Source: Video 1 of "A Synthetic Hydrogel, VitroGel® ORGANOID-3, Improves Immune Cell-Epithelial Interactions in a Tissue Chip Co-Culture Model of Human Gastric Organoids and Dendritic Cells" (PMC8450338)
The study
The authors adapt a millifluidic chip with media flow to co-culture human stomach organoids, embedded in a gel, with human dendritic cells made from blood monocytes, and compare gel materials.

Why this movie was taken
It is one of two live co-culture recordings, one per gel. Dendritic cells (green, CellTracker Green dye) were pumped into the chip for 30 min over gel holding gastric organoids (red, mCherry), then kept under slow flow. Confocal stacks (10x, 11 µm z-step, every 10 min per the methods) are shown as one 3D box, about 1500 x 1500 µm wide, z axis about 3400 to 4100 µm, gel surface side up. Coloured lines, where present, are Imaris cell tracks. Printed clock 0:00:00 to 20:30:03 (h:min:s); 43 frames, so about 29 min apart if even. Scale bar 200 µm.

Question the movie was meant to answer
Do the dendritic cells move within this gel over about 20 h, and where are they relative to the organoids?

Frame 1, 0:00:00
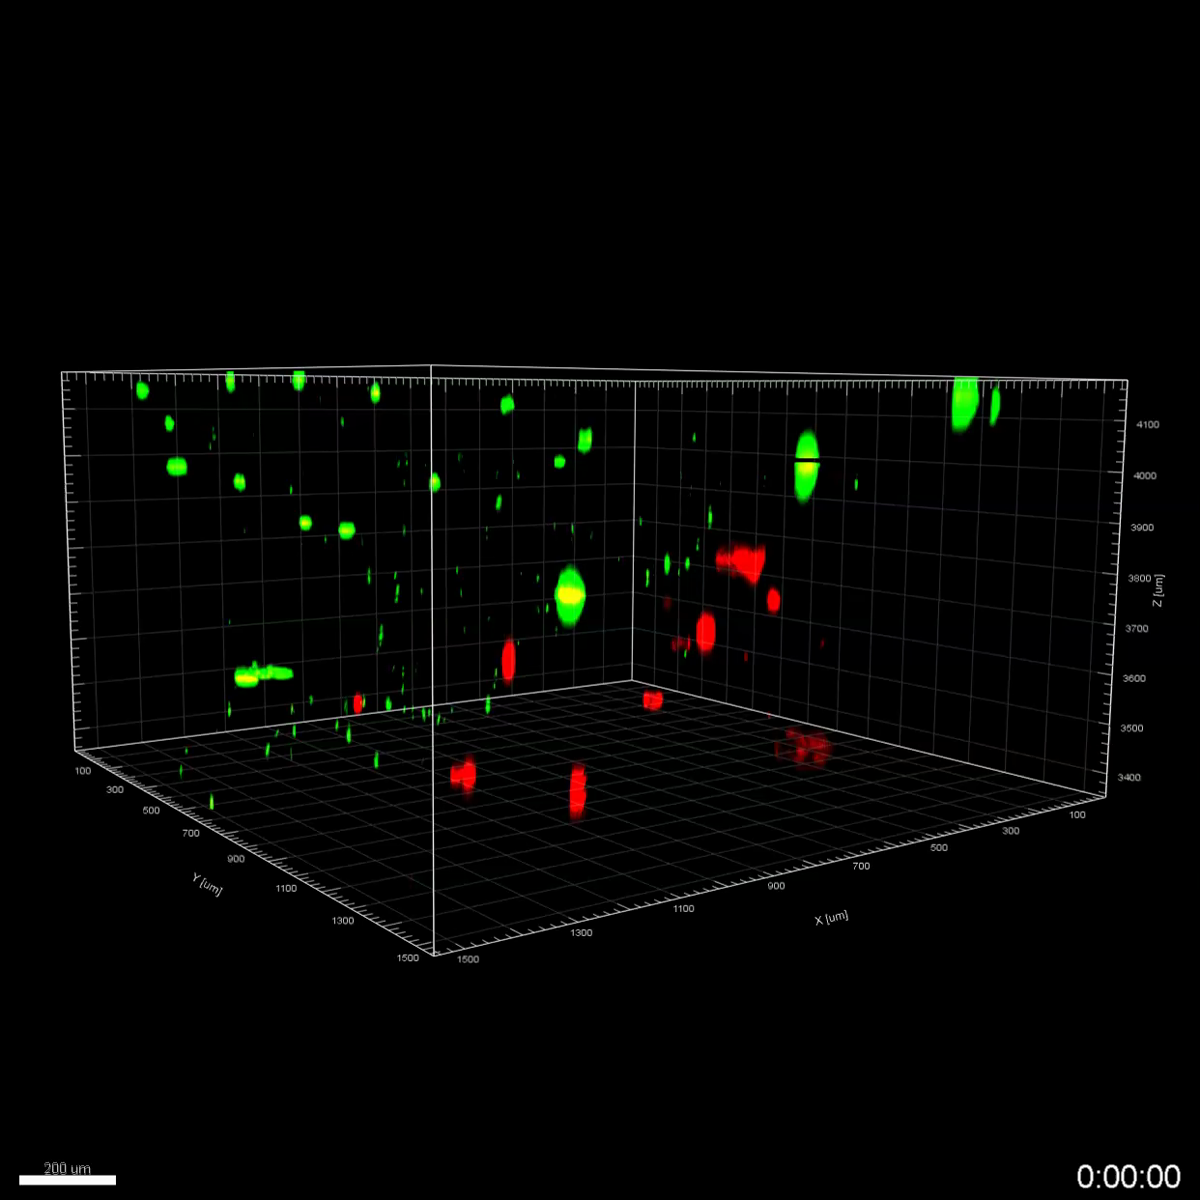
This chip rebuilds part of the stomach wall: human gastric epithelium, grown as mCherry organoids in gel, meets monocyte-derived dendritic cells delivered in flowing medium. In the stomach, dendritic cells lie mostly in the connective tissue and partly against the glands (PMC6308147), where they sample antigen and follow chemokines. How they crawl depends on the matrix. Immature human monocyte-derived dendritic cells squeeze through porous collagen in an amoeboid way, but in Matrigel they elongate, form podosomes and need proteases to open a path (PMC5936769). The gel here, probably Matrigel, is a dense basement-membrane matrix, so the test is whether they can make their way through it toward the organoids.

At the start, the two populations are largely separate. The organoids are small, scattered structures, mostly in the lower and middle part of the volume, while CellTracker-labelled dendritic cells are few and sit mostly higher up and away from them. The gel surface is not marked, so many of these cells may still be suspended in medium rather than inside the gel. The many small spots are about the size of single cells; the few bodies roughly 60 µm or more across are too large for one cell and are probably clumps. Vertical stretching of both cell types is largely axial blur, so it does not show cell polarity. A few small dendritic cells appear near organoids, but perspective cannot prove contact.

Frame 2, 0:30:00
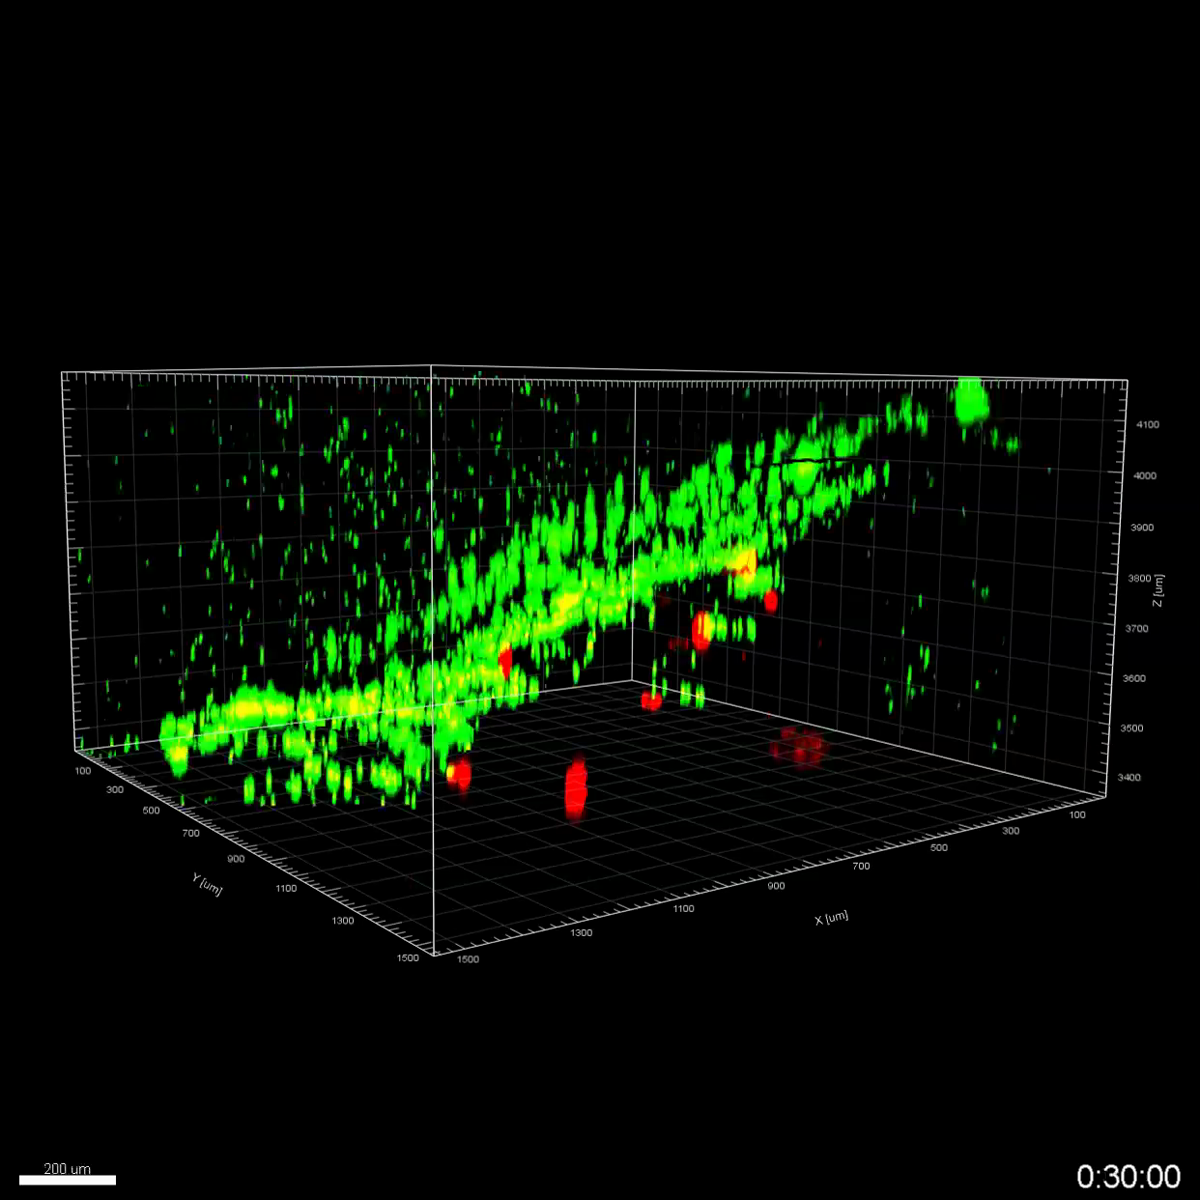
The dendritic cells arrive in bulk and settle as a population: within 30 min, a few scattered cells become hundreds, forming a broad sloping layer across the chamber. Neither division nor crawling could do this, since dendritic cells in other 3D matrices cover only a few µm per minute. The pumped medium is probably delivering them, with gravity dropping them onto an uneven or tilted gel surface that halts them. The large bodies seen at the start lie along the same slope, so they were probably early clumps already resting there, and the scattered cells still above the layer are probably in medium.

The organoids hold position, mostly at or below the layer, so the gel is anchoring them. Several now have dendritic cells beside or overlapping them, but projection and signal overlap cannot establish contact. The deeper patches may follow dips in the surface; invasion is not shown yet.

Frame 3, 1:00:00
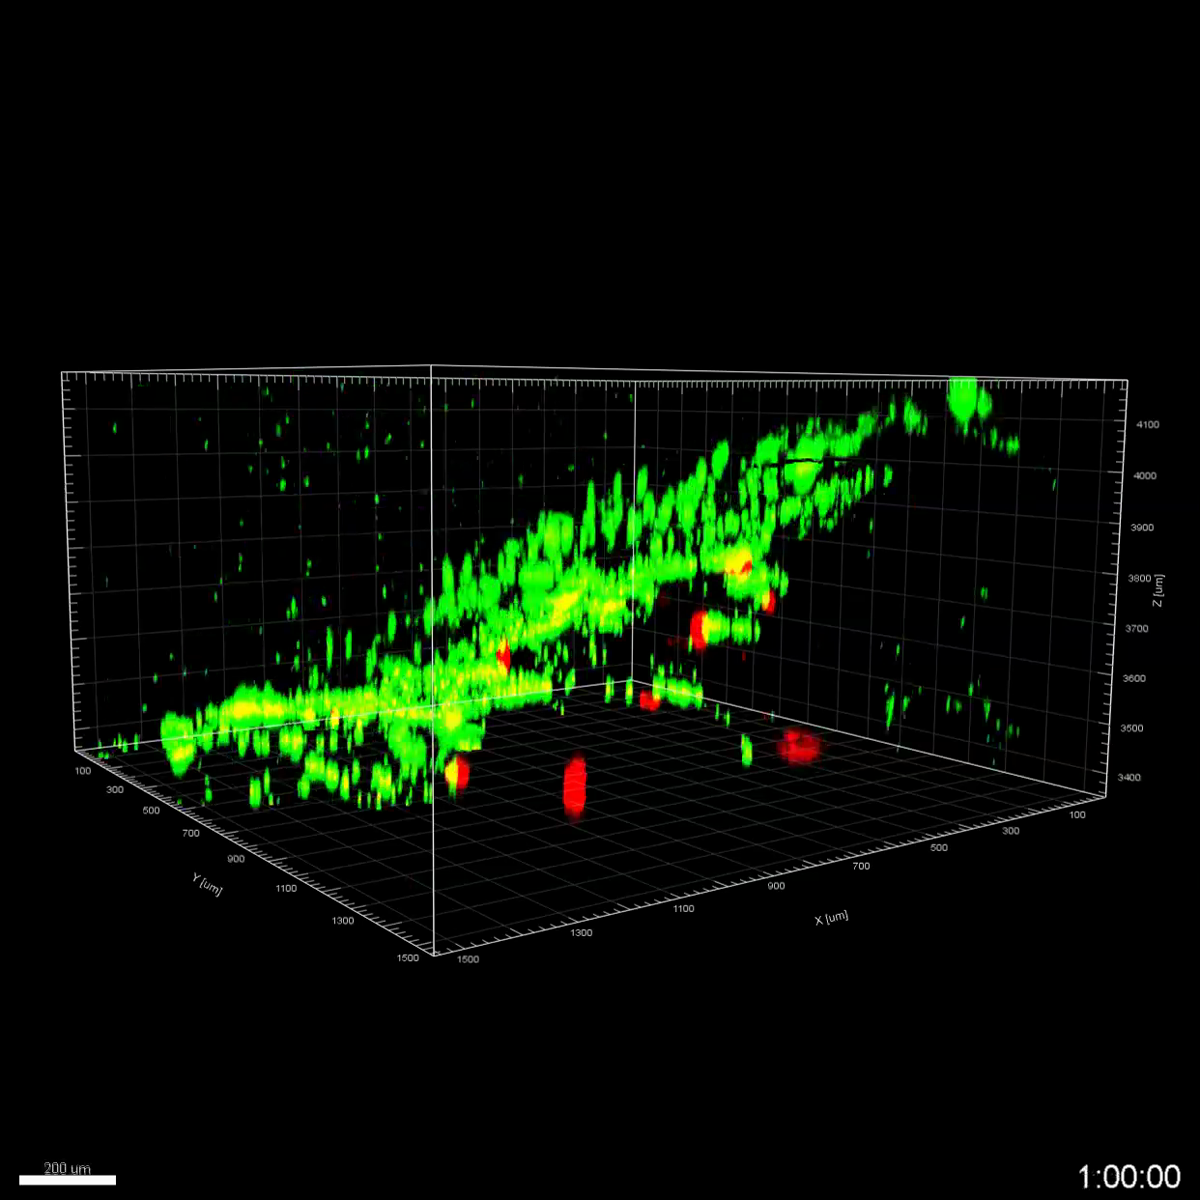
The delivery phase is ending, and the dendritic cells are becoming a settled layer. Fewer than half as many bodies remain scattered above the slope, as expected if the 30 min loading has stopped and the stragglers have settled or been washed away. Some still hang there, so slow flow may be keeping small cells or debris aloft.

Within the layer, separate cells have merged into broader patches. Late arrivals could fill the gaps, but dendritic cells also form clusters in culture (PMC6783514), and short crawls of tens of micrometres would fit this interval. Without following individual cells, I cannot separate these.

Below the main slope, the patches beside two organoids have filled in, and another cell or small group appears deep near a third. The patches fill in at nearly constant depth, so settling into dips still explains them better than invasion. The layer's lower edge shows no general advance into the gel.

That third organoid, the farthest one, starts to change: its dim, patchy body brightens clearly and begins to look like one mass. Its cells may be drawing together, or a thin-walled cyst may be shrinking; a focus change could look similar. The other organoids hold position.

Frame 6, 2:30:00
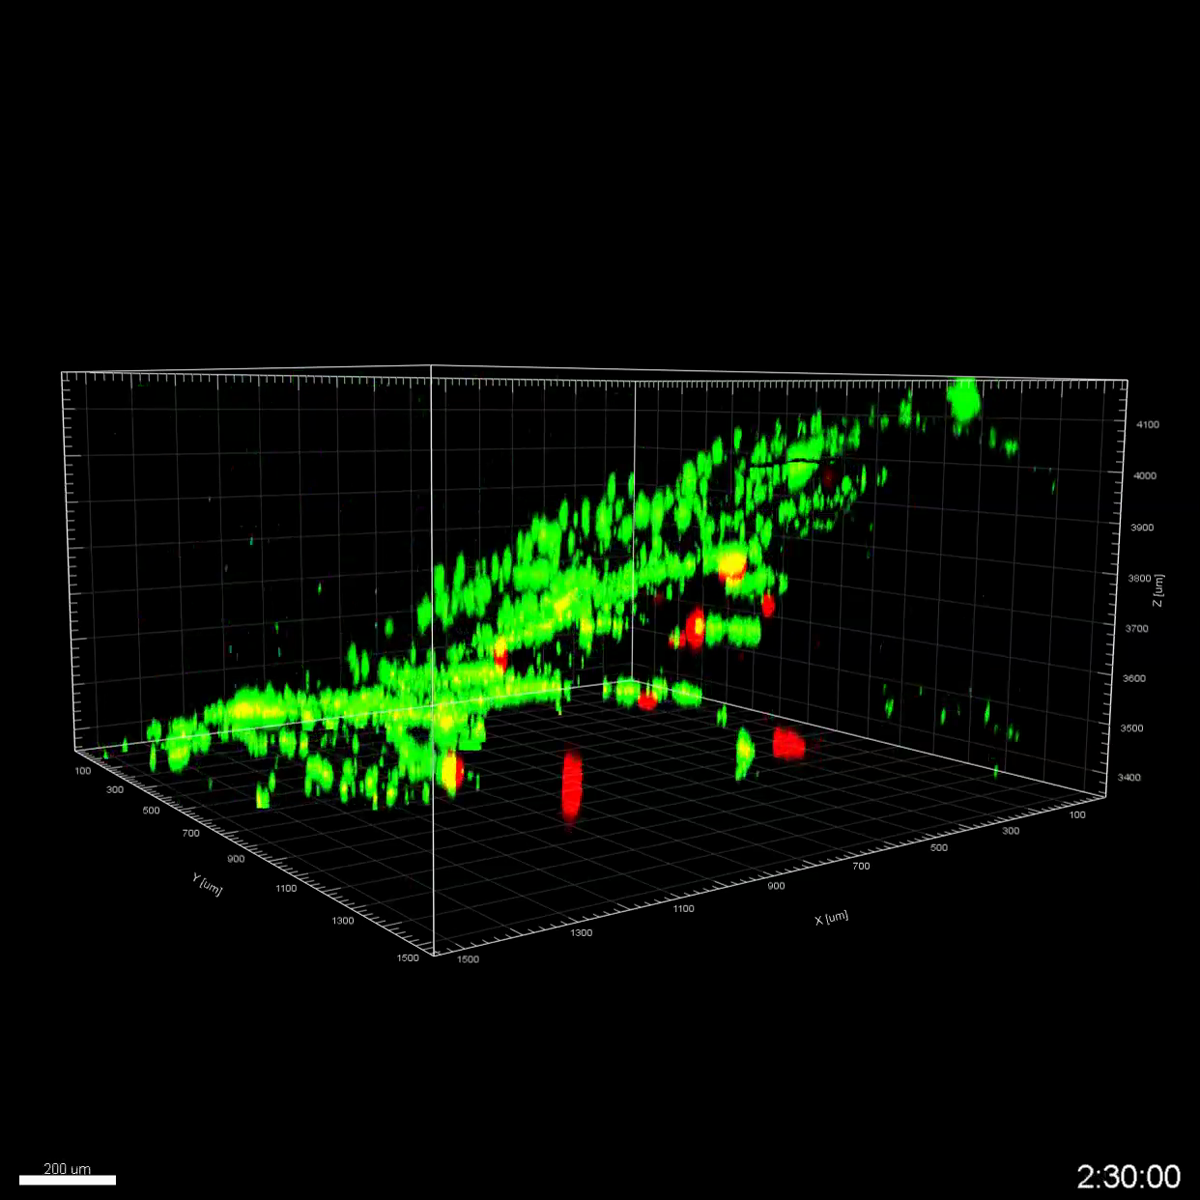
Dendritic cells are now shifting from delivery to local rearrangement and holding their layer rather than invading the gel. The scattered signal above them dwindles to almost nothing over 90 minutes, too slowly for freely sinking cells, so much of it was probably small debris or stragglers kept aloft by flow. The layer also loses small pieces and opens gaps, which fits wash-off and short crawls into clusters, though cells are not followed individually. At the low end its lower edge stays at one level, as if on a firm surface or at the limit of the imaged volume.

Near organoids, dendritic signal builds up. The deep group beside the farthest organoid enlarges steadily while reaching only a few tens of micrometres lower, so one or more cells probably joined it. One organoid at the low end of the layer goes from under half overlapped to about 70% by 2:00, suggesting recruitment or contact, though projection cannot confirm either.

The farthest organoid completes its change into a smaller, brighter body, narrowing from about 100 to 70 µm. It may have lost lumen fluid and collapsed, as gastric organoids can, or its cells may have pulled together, but a focus change could look similar. It also starts to drift sideways toward the deep group.

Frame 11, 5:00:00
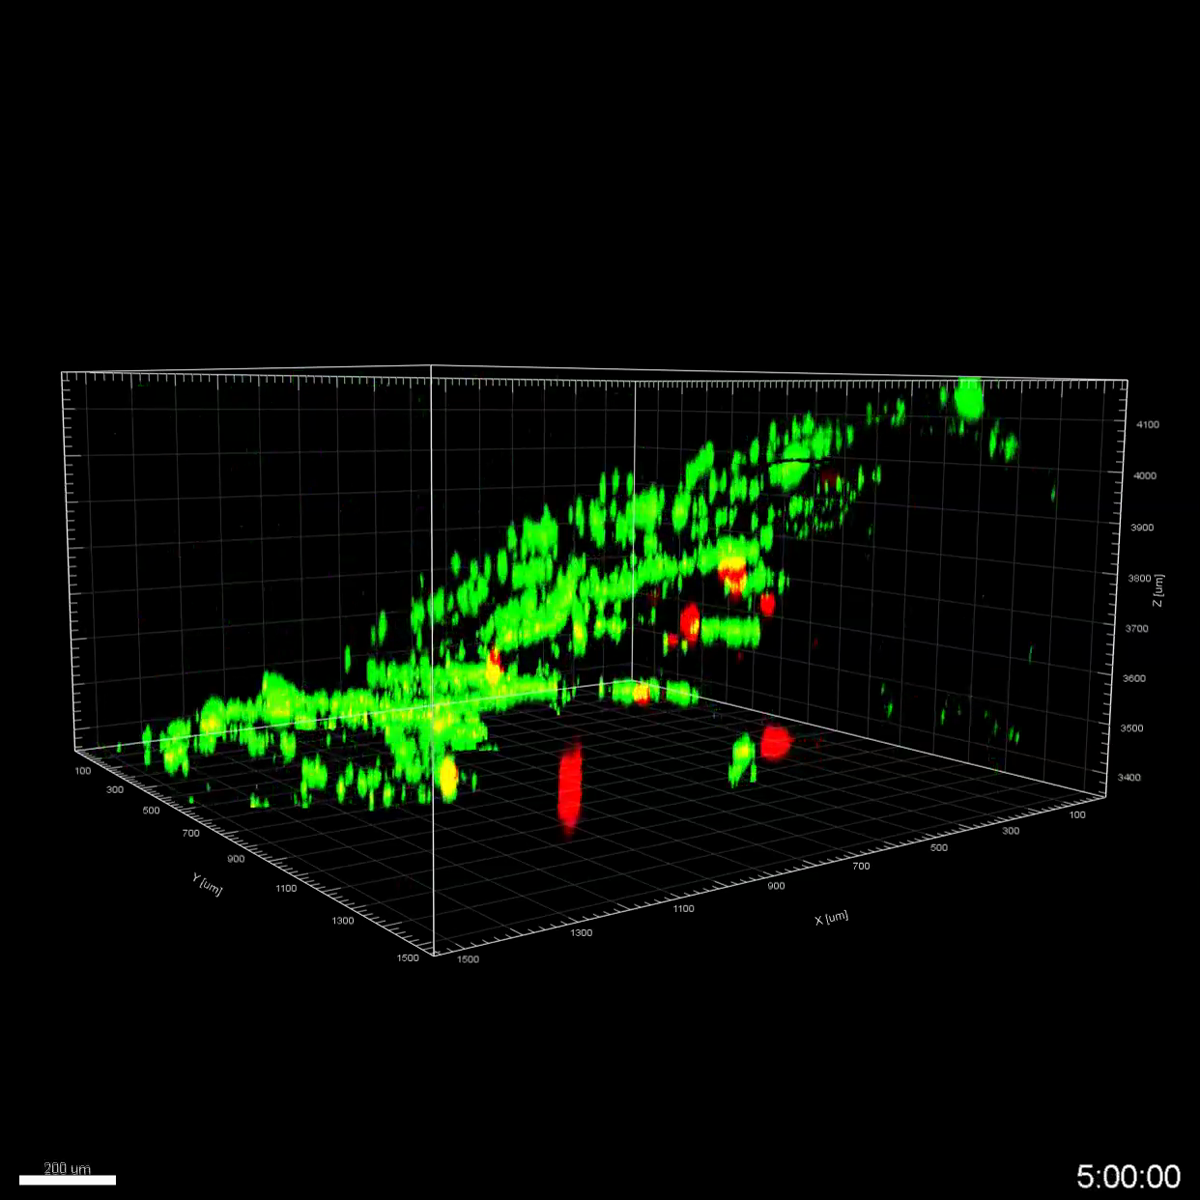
The dendritic cells are consolidating into clusters at the layer while advancing little into the gel. Their continuous cover breaks into separate clumps with wider gaps, and one mound builds up at the low end, mostly between 4:00 and 4:30. Short crawls and cell-cell adhesion are the likely cause, though detachment and dye loss may also thin the layer.

Overlap with the epithelium stays selective and changeable. CellTracker signal increasingly overlaps one organoid at the layer and nearly covers another by 3:00, but recedes from the underside of a third, from about 80% to under 60% of its outline, which argues against steady recruitment. The tall, deep organoid remains without dendritic neighbours, so proximity to an organoid alone does not draw cells through this gel within five hours. That organoid is nevertheless growing in outline, by about a third since 2:30 and mainly in height; growth, lumen swelling or rising mCherry could all contribute.

The farthest organoid rounds up and drifts steadily toward its deep dendritic group, about 20 µm farther than the tall organoid drifts. Gel relaxation or cell traction could carry it. The group itself sends a small extension downward, possibly one cell crawling, but makes no long advance.

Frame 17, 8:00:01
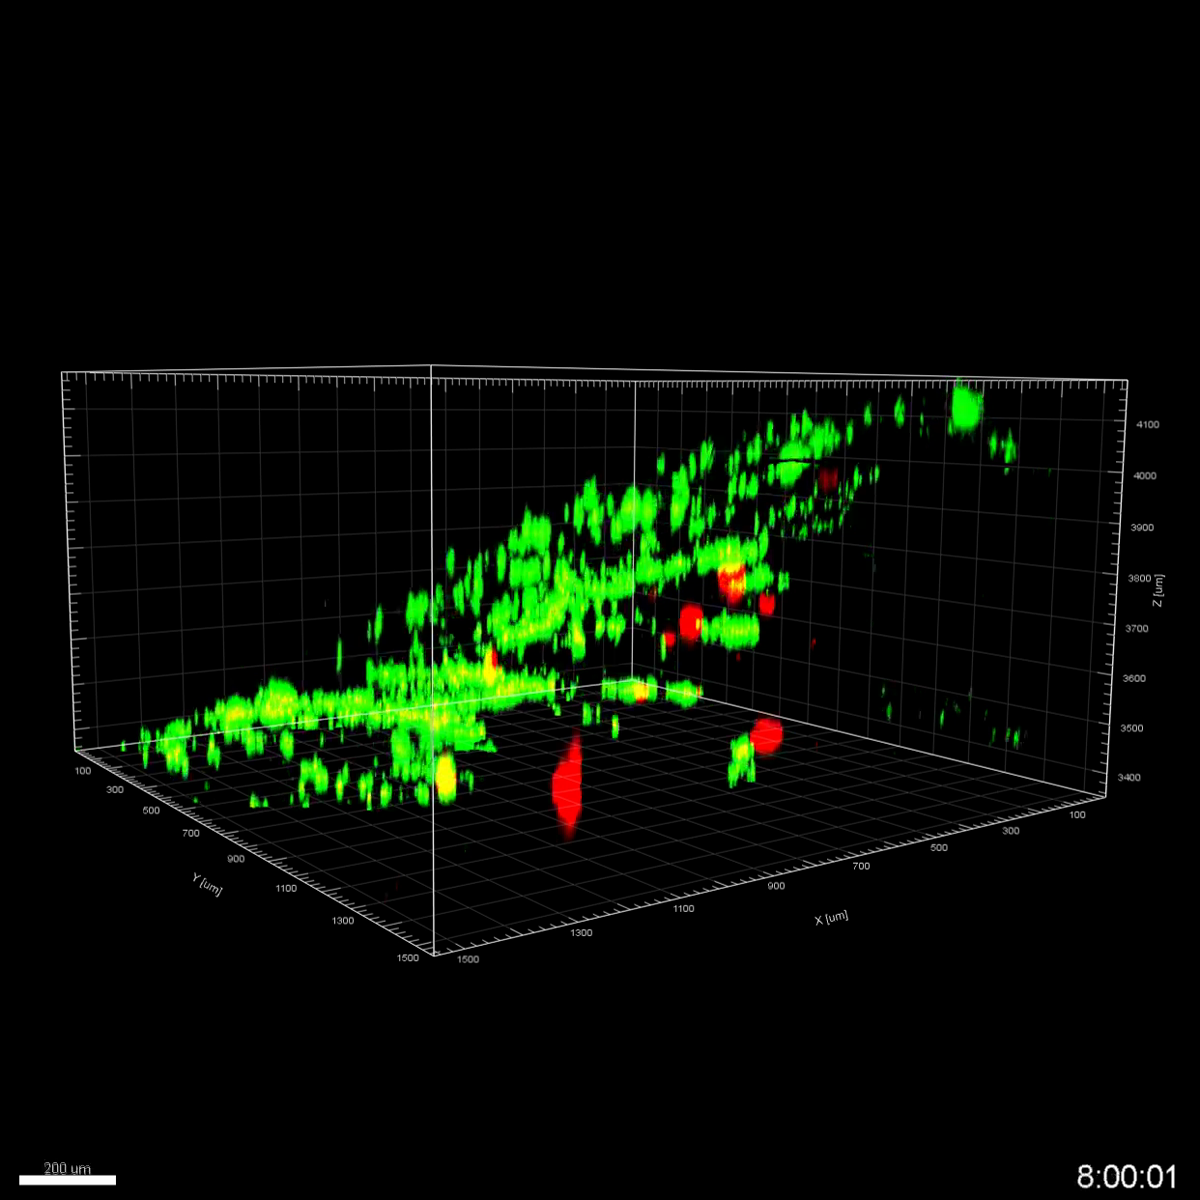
The dendritic cells now mostly hold their places in clusters, with only a few venturing below. One cell-sized body appears just beneath the layer by 5:30 and stays near that depth. A second lies about 50 µm farther on only at 8:00, a distance a dendritic cell could probably crawl between frames. These may be the first scouts, but they are too few and untracked to show general invasion, as the main layer does not descend.

The deep dendritic group barely moves, while the farthest organoid keeps drifting toward it until their outlines meet in projection. The organoid, not the immune cells, closes this gap. Traction through the matrix remains possible, as does local gel relaxation.

The organoids also change shape: the tall, deep one bulges below a tapering top, and one near the layer becomes rounder. Epithelial remodelling or fluid-driven swelling could do this. Dendritic overlap increases on one organoid but recedes on another, so association remains selective.

